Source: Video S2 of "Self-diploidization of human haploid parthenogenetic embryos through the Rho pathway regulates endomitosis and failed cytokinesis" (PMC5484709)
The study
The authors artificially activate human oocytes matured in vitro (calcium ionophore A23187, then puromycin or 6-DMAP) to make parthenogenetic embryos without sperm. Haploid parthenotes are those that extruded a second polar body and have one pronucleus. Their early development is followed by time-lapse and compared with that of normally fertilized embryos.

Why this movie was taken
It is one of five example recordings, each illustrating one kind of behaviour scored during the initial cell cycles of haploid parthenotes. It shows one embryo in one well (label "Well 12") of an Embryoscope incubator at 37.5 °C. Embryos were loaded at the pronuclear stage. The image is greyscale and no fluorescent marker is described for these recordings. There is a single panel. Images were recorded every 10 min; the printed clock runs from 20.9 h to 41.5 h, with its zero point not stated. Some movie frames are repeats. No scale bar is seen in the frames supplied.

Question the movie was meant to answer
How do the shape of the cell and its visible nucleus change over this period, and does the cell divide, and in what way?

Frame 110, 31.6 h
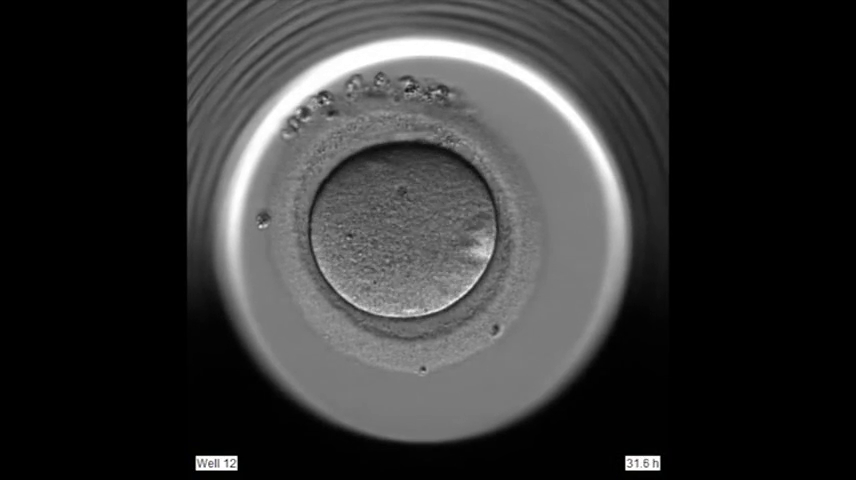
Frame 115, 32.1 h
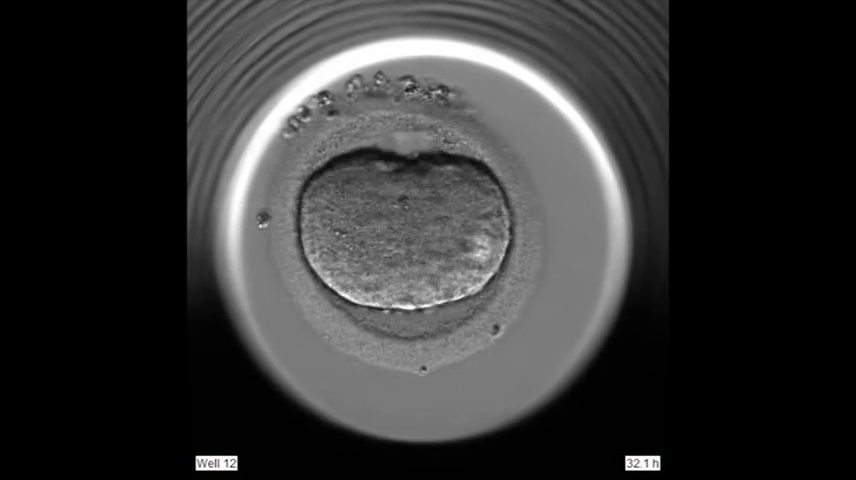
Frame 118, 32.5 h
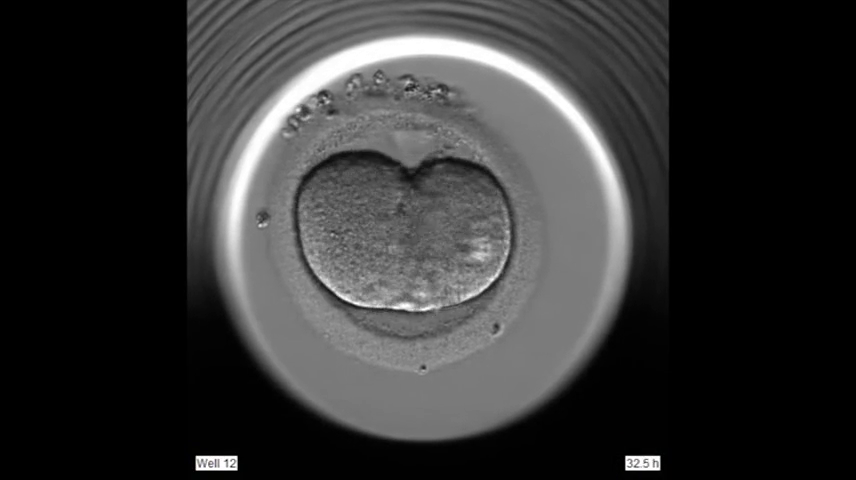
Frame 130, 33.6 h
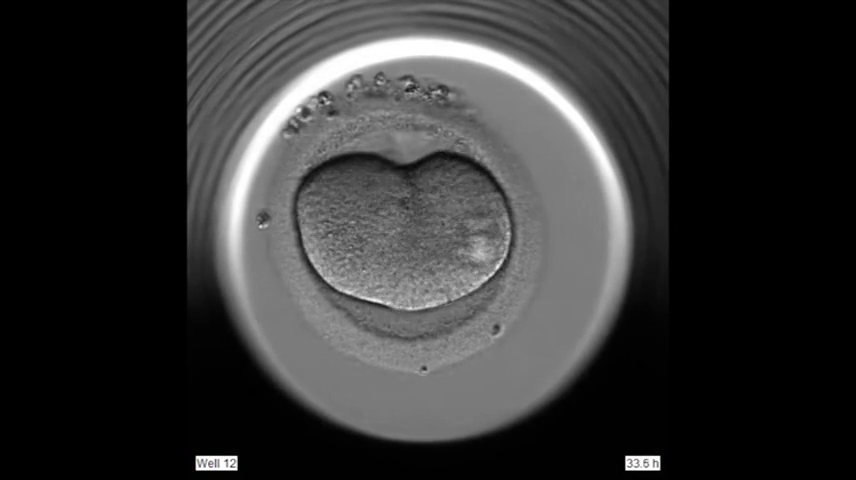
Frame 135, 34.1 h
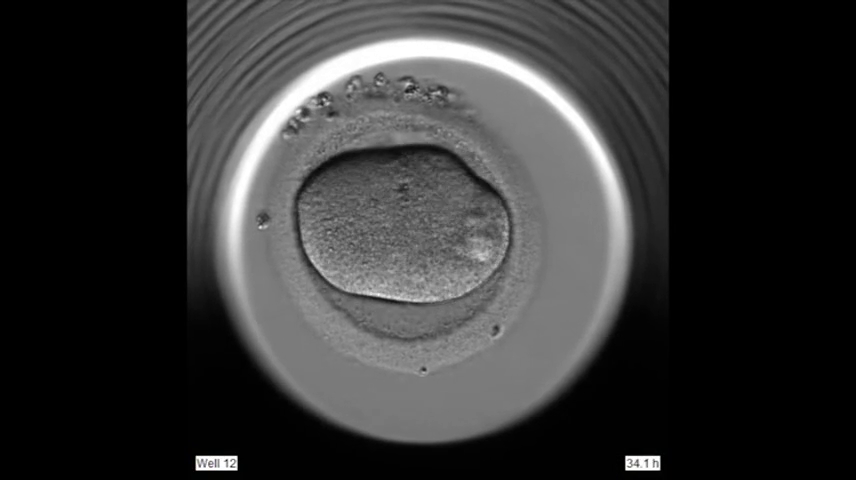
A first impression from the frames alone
The first furrow lies across the probable polar-body axis, not through it. Seen: from 31.6 h the cell lengthens roughly along the line from its centre to the refractile patch. The notch at 32.1-33.3 h forms about a quarter-turn around the margin from that patch, so the attempted plane would separate a patch-bearing lobe from the granule-rich lobe. Known: first cleavage in mammalian eggs is often described as passing near the second polar body, although polar bodies can drift. Inference: if the patch marks the site of meiotic extrusion, the spindle was turned about 90 degrees from the usual orientation. Without sperm centrioles or a second pronucleus, a cue that normally sets spindle orientation may be missing, and misorientation could contribute to failure. The earlier notes describe the one-sided start but not this orientation.

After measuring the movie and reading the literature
Failed first furrow lies off the polar-body axis
In the one sperm-free human embryo here that was filmed trying and failing to divide, the furrow formed about a quarter-turn away from the probable polar body, but whether that orientation is unusual or harmful was not tested.

The test this idea needs, angles in failed and completed haploid parthenotes, cannot be run here. There is one failed furrow and one completed first division, and the latter is ambiguous.

In the one failed embryo the geometry is as the first reader described. The egg is nearly a perfect circle until 31.5 h, then stretches within about half an hour to an aspect ratio of 1.4. The stretch points 13-17 degrees from the bright marginal patch, and the notch forms 100-113 degrees round the margin from it. In the image the attempted plane leaves the patch well inside one lobe.

The patch is probably polar-body material: as the cell recoils it comes out as several refractile pieces, and it held its place for ten hours before furrowing. But it is out of focus and inside the outline. A simple correction takes the apparent 75 degrees between plane and patch to about 58. The notch also flattens after 33.8 h and a new dent appears nearer the patch. 'About 90 degrees' is an upper reading.

Cause and mechanism are untested, and evidence points both ways. Against a special meaning: a random plane misses a landmark by over 30 degrees half the time; 30 of 103 and 49 of 138 fertilized human embryos scored as misaligned still divided and became blastocysts; and all 5 rhesus parthenotes, also without sperm, furrowed within 60 degrees, so lack of sperm does not in itself produce this angle. For it: 39 of 56 rhesus ICSI furrows passed within 30 degrees of the polar body, so the usual orientation is real; misaligned human embryos gave fewer live births; and in the completed parthenote S1 the plane runs within 1-2 degrees of one of two candidate polar bodies, although it misses the other by 61-64 degrees.

The source paper does not mention the angle in the passages and figures read. It attributes failed cytokinesis to weak Rho-pathway activity, and finds that furrows start at a normal time but that this last phase is prolonged.

What is left as new is one projected angle in one human haploid parthenote; the kind of measurement is already published in monkeys (PMC6814755) and human embryos (PMC13221487). The best explanation is ordinary variation in cleavage orientation, in an embryo whose furrow failed for another reason. I put the stronger claim, that such furrows fail more often, at about 7%.

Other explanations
1. Spindle misoriented by loss of a sperm or second-pronucleus cue, contributing to failure (about 8%). For: single pronucleus; large projected angle; S1's left body in the plane. Against: misaligned fertilized embryos complete division; 5/5 rhesus parthenotes, also without sperm, furrowed within 60 deg, so losing the sperm does not by itself give this angle; the source paper ties failure to weak Rho/actomyosin. 
2. Polar body moved from its extrusion site, so the patch is no landmark (about 13%). For: fragments late; amoeboid second polar bodies in 120/282 human zygotes. Against: stable from 20.9 to 31.6 h; earlier movement not filmed.
3. Projection: true plane passes near a body above or below focus (about 6%). For: out-of-focus patch. Against: about 58 deg remains if the axis is in plane.
4. Egg shape (short-diameter rule, PMC11741683) set the plane (about 5%). For: prior long axis was often within 30 deg of horizontal. Against: AR only 1.01-1.02 with a wandering axis, and S1 (AR about 1.05, axis near 0) elongated along -73 deg. 
5. Patch is not a polar body (about 3% as main explanation).
A second body hidden in the furrow was not found: the pale wedge is smooth perivitelline space (SD 3-6 grey levels) that goes when the notch closes; a body out of focus cannot be excluded.

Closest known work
Nearest: PMC6814755 (opened), rhesus/baboon. Same: furrow angle to second polar body, including 5 parthenotes without sperm: 3/5 at 0-30, 2/5 at 31-60, 0/5 >60 deg; random cortical or polar furrow sites. Differs: monkey, ploidy not stated in the table, no link to failed cytokinesis. 
PMC13221487 (opened): human IVF/ICSI blastocysts, plane-polar-axis misaligned in 30/103 and 49/138, lower live birth. Same: the human alignment question. Differs: fertilized, completed, two classes rather than degrees.
PMC11741683 (opened in passages): mouse plus published human and bovine movies; cleavage follows the shorter diameter better than the animal-vegetal axis. Differs: fertilized, completed. 
PMC11989818 (opened in passages): human second polar bodies often move; no cleavage angle there. 
PMC5484709 (source, opened): failed cytokinesis and the Rho explanation. 
Left as new: one projected angle in one human haploid parthenote with a failed furrow.

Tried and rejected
First contour tracking leaked, replaced by a constrained tracker. Hidden body in the furrow: not found. Pre-division shape as predictor: not supported. S1 contrast with both candidate bodies: 61-64 deg for one, 1-2 deg for the other, so inconclusive. S3, S4, S5 not scorable. Five searches found no furrow-polar-body angle in human haploid parthenotes.

